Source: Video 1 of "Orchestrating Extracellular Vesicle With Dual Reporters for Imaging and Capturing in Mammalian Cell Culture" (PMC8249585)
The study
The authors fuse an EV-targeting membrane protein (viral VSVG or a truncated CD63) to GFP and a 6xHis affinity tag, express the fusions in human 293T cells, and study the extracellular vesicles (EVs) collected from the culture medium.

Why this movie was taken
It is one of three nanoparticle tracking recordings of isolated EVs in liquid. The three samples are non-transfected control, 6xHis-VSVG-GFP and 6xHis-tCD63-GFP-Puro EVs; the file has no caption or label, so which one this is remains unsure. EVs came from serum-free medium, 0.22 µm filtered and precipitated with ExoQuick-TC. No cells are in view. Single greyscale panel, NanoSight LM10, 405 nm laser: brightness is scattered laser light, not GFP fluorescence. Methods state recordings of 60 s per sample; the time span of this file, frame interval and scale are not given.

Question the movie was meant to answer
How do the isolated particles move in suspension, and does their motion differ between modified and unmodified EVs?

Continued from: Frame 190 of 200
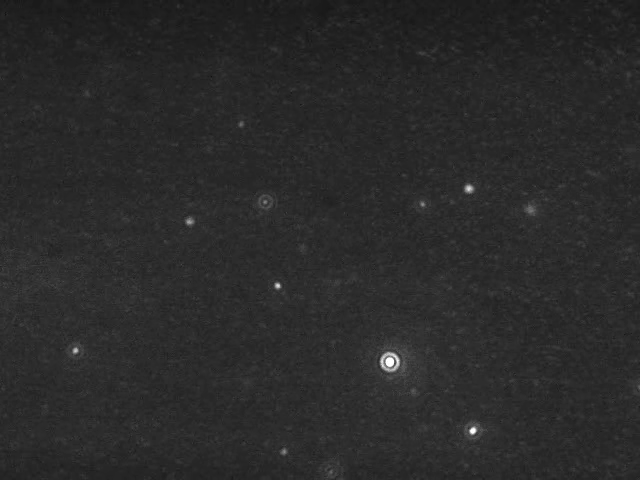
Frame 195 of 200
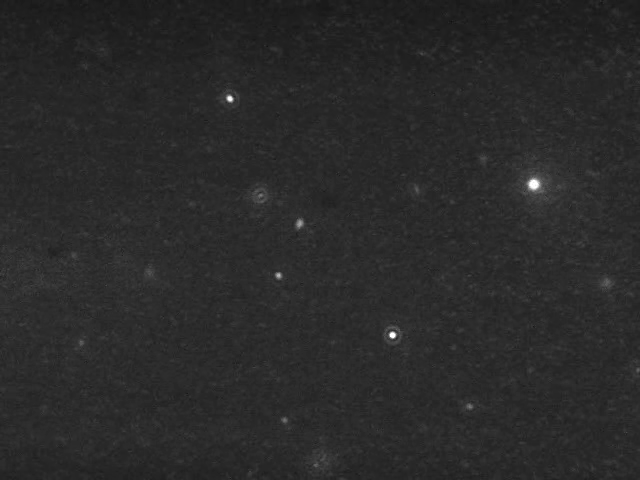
The vesicles' unequal progress is plain again. The brilliant particle and several others travel roughly three to four times as far downstream as a ringed mid-field particle and one near the side of the field. Five steps alone could exaggerate such a gap, but these two slow particles have drifted more slowly than most since they entered, so a slow layer probably contributes. Sideways, a small downstream particle and the halo-bearing particle's compact neighbour move in opposite directions, as diffusion within the drift would allow.

The brilliant particle's core elongates for one frame, then rounds and shrinks as its rings weaken. Meanwhile the halo-bearing particle dims, recovers, dims again and then flares to saturation while its neighbour fades. Nothing visibly joins or leaves either one, so changing illumination, depth or orientation remains likelier than growth or rupture.

The flare produces a diffuse halo without crisp rings, whereas the small downstream particle gains a ring as it brightens. Scattering strength alone cannot set ring visibility, so depth or the side of focus probably matters too.

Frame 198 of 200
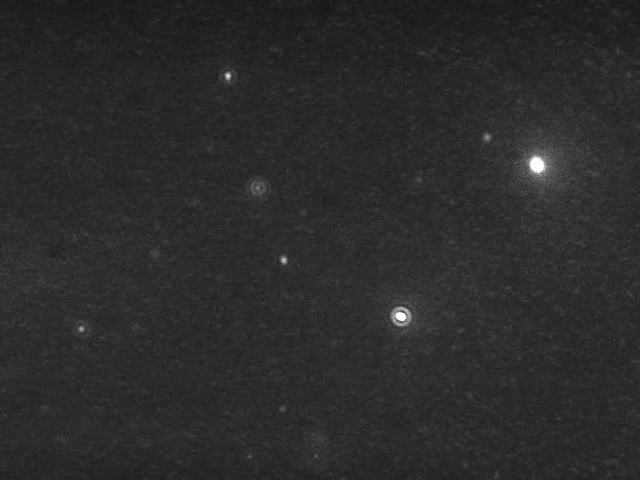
The flow carries the suspension on while Brownian steps scatter it. The mid-field ringed particle slips slightly back before moving on and is among the slowest, while the ringed particle farthest downstream covers about three times its distance. Both have rings, so rings alone do not identify slow liquid, and three steps are too few to rank layers. The brilliant particle, halo-bearing particle and its neighbour keep broadly similar pace in the faster group.

The brilliant particle flares as the halo-bearing one dims, then shrinks somewhat as the latter flares to saturation. Neither visibly gains or loses material, and the neighbour that had faded returns on its own path, so this is changing scattering rather than growth or vesicle loss.

The brilliant particle's core and ring first stretch together, consistent with Brownian blur. One frame later the core tilts the other way while the ring stays nearly round; blur alone explains that less easily. Because this particle also jitters less than most, a larger, tumbling aggregate is a reasonable candidate here, although saturation could distort the core too. Several fainter particles fade, probably through depth or illumination. Nothing reveals which sample this is.

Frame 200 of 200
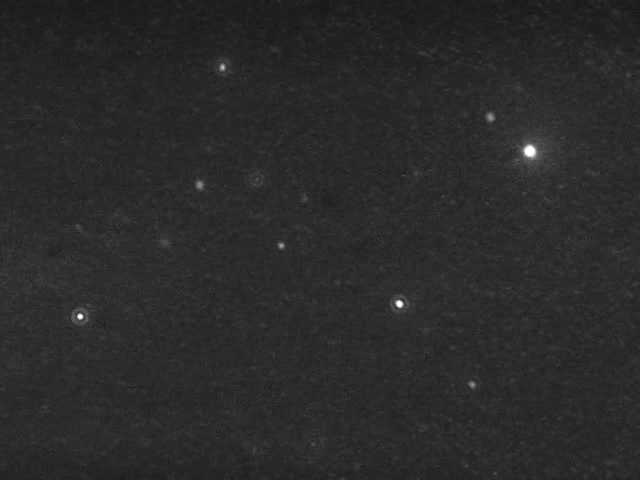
The flow carries the vesicles downstream to the end, with diffusion still reshuffling their pace. The ringed particle farthest downstream, which had covered about three times the distance of the mid-field ringed one, now advances no farther than it. The halo-bearing particle's compact neighbour goes more than twice as far as either, mostly in its first step, while it and the halo-bearing particle draw closer sideways without touching.

Several cores stretch along different axes for one frame, then round up, as independent Brownian blur would produce. The brilliant and halo-bearing particles shrink together, so their alternation was not a rule. A ringed particle near the opposite side brightens as they dim, again excluding a purely shared laser change. Two spots become visible inside the field, probably from depth or better illumination.

I never saw clear lasting aggregation or fusion. Over the whole movie the particles' mean squared displacement grows in proportion to elapsed frames once each track's own drift is removed, equally along and across the flow, as Brownian motion requires. Whether the fusion protein alters it needs drift-corrected tracks compared across identified samples.

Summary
The suspended particles are probably mostly vesicles shed by 293T cells, perhaps mixed with aggregates or co-precipitated protein. With no motor of their own, they move by water-molecule collisions and by liquid flow. The file gives no time scale, so times are frame numbers. The sample starts dilute (frame 1). A shared drift of about 4.5 pixels per frame runs throughout, with random steps of nearly 3 pixels per frame along each axis superimposed, and particles enter and leave continually. Over a few frames those random steps alone make neighbours' progress differ two-fold, so only long tracks reveal layering. They do: drift speeds vary about twice as much as diffusion would allow, a particle that is fast in the first half of its track tends to be fast in the second, and ringed particles drift about a fifth slower, so flow probably varies with depth. A diffuse scatterer passes through from about frame 154 to 180, and a close pair overlaps around 151–161, then separates by 170–173. Particles repeatedly flare and fade for two or three frames, independently of one another and without visible joining or splitting. I saw no clear lasting aggregation or fusion.

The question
This movie answers the first part well. Once each track's own drift is removed, mean squared displacement grows in proportion to elapsed frames, equally along and across the flow, and sideways steps of different particles are unrelated. That is Brownian diffusion carried on an uneven flow, and nothing suggests active movement. Near-overlaps at frames 97–99 and 151–161 end in separation, showing no clear sticking.

It does not settle whether modified and unmodified EVs move differently, because none of the three recordings is identified and scattered light cannot reveal the fusion protein. The other two recordings drift in the same direction at similar speeds, so the flow probably belongs to the chamber rather than to one sample. Their typical diffusion is also similar (about 4.1 pixels squared per frame here, 3.8 and 4.4 in the others, with overlapping uncertainty). If frame interval and scale match, any effect of the fusion protein on hydrodynamic size is too small to show in these short clips. Known sample identity, frame interval, scale, temperature and viscosity are still needed.

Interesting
First, size shows in the jitter better than in a momentary flare. The brilliant ringed particle crossing between frames 50 and 166 diffuses at less than half the typical rate, which suggests about twice the typical hydrodynamic diameter. Confidence is moderate, because its whole track is consistent. Its flicker, like that of other particles, is not shared across the field, so laser power does not explain it; orientation, depth or fine-scale illumination could. Stretched cores tend weakly to lie along the particle's own motion, so blur contributes and my confidence in tumbling is low. Polarised scattering and spherical bead controls would test it.

Second, the diffuse scatterer (frames 154–180) may be a large aggregate formed during ExoQuick precipitation, after filtration. It moves faster than any vesicle tracked at length and with only about a third of their random step size, which favours a much larger body in fast liquid. Confidence is moderate, although defocus hides its size and material. Refocusing on it, or comparing precipitated EVs with size-exclusion-purified EVs, with detergent and protease treatments, would help distinguish vesicle clumps from protein.

Third, the close pair (frames 151–173) passes and separates, suggesting that these particles do not readily adhere. Confidence is low, since they may have been at different depths. In other work laser-driven convection carries particles in depth during such recordings (PMC8478152), which could also help explain why spots appear and vanish inside the field. In other work VSVG drives fusion at acidic pH, so three-dimensional tracking of identified VSVG and control EVs at neutral and acidic pH, plus a lipid-mixing assay, could test whether the protein alters contact outcomes.

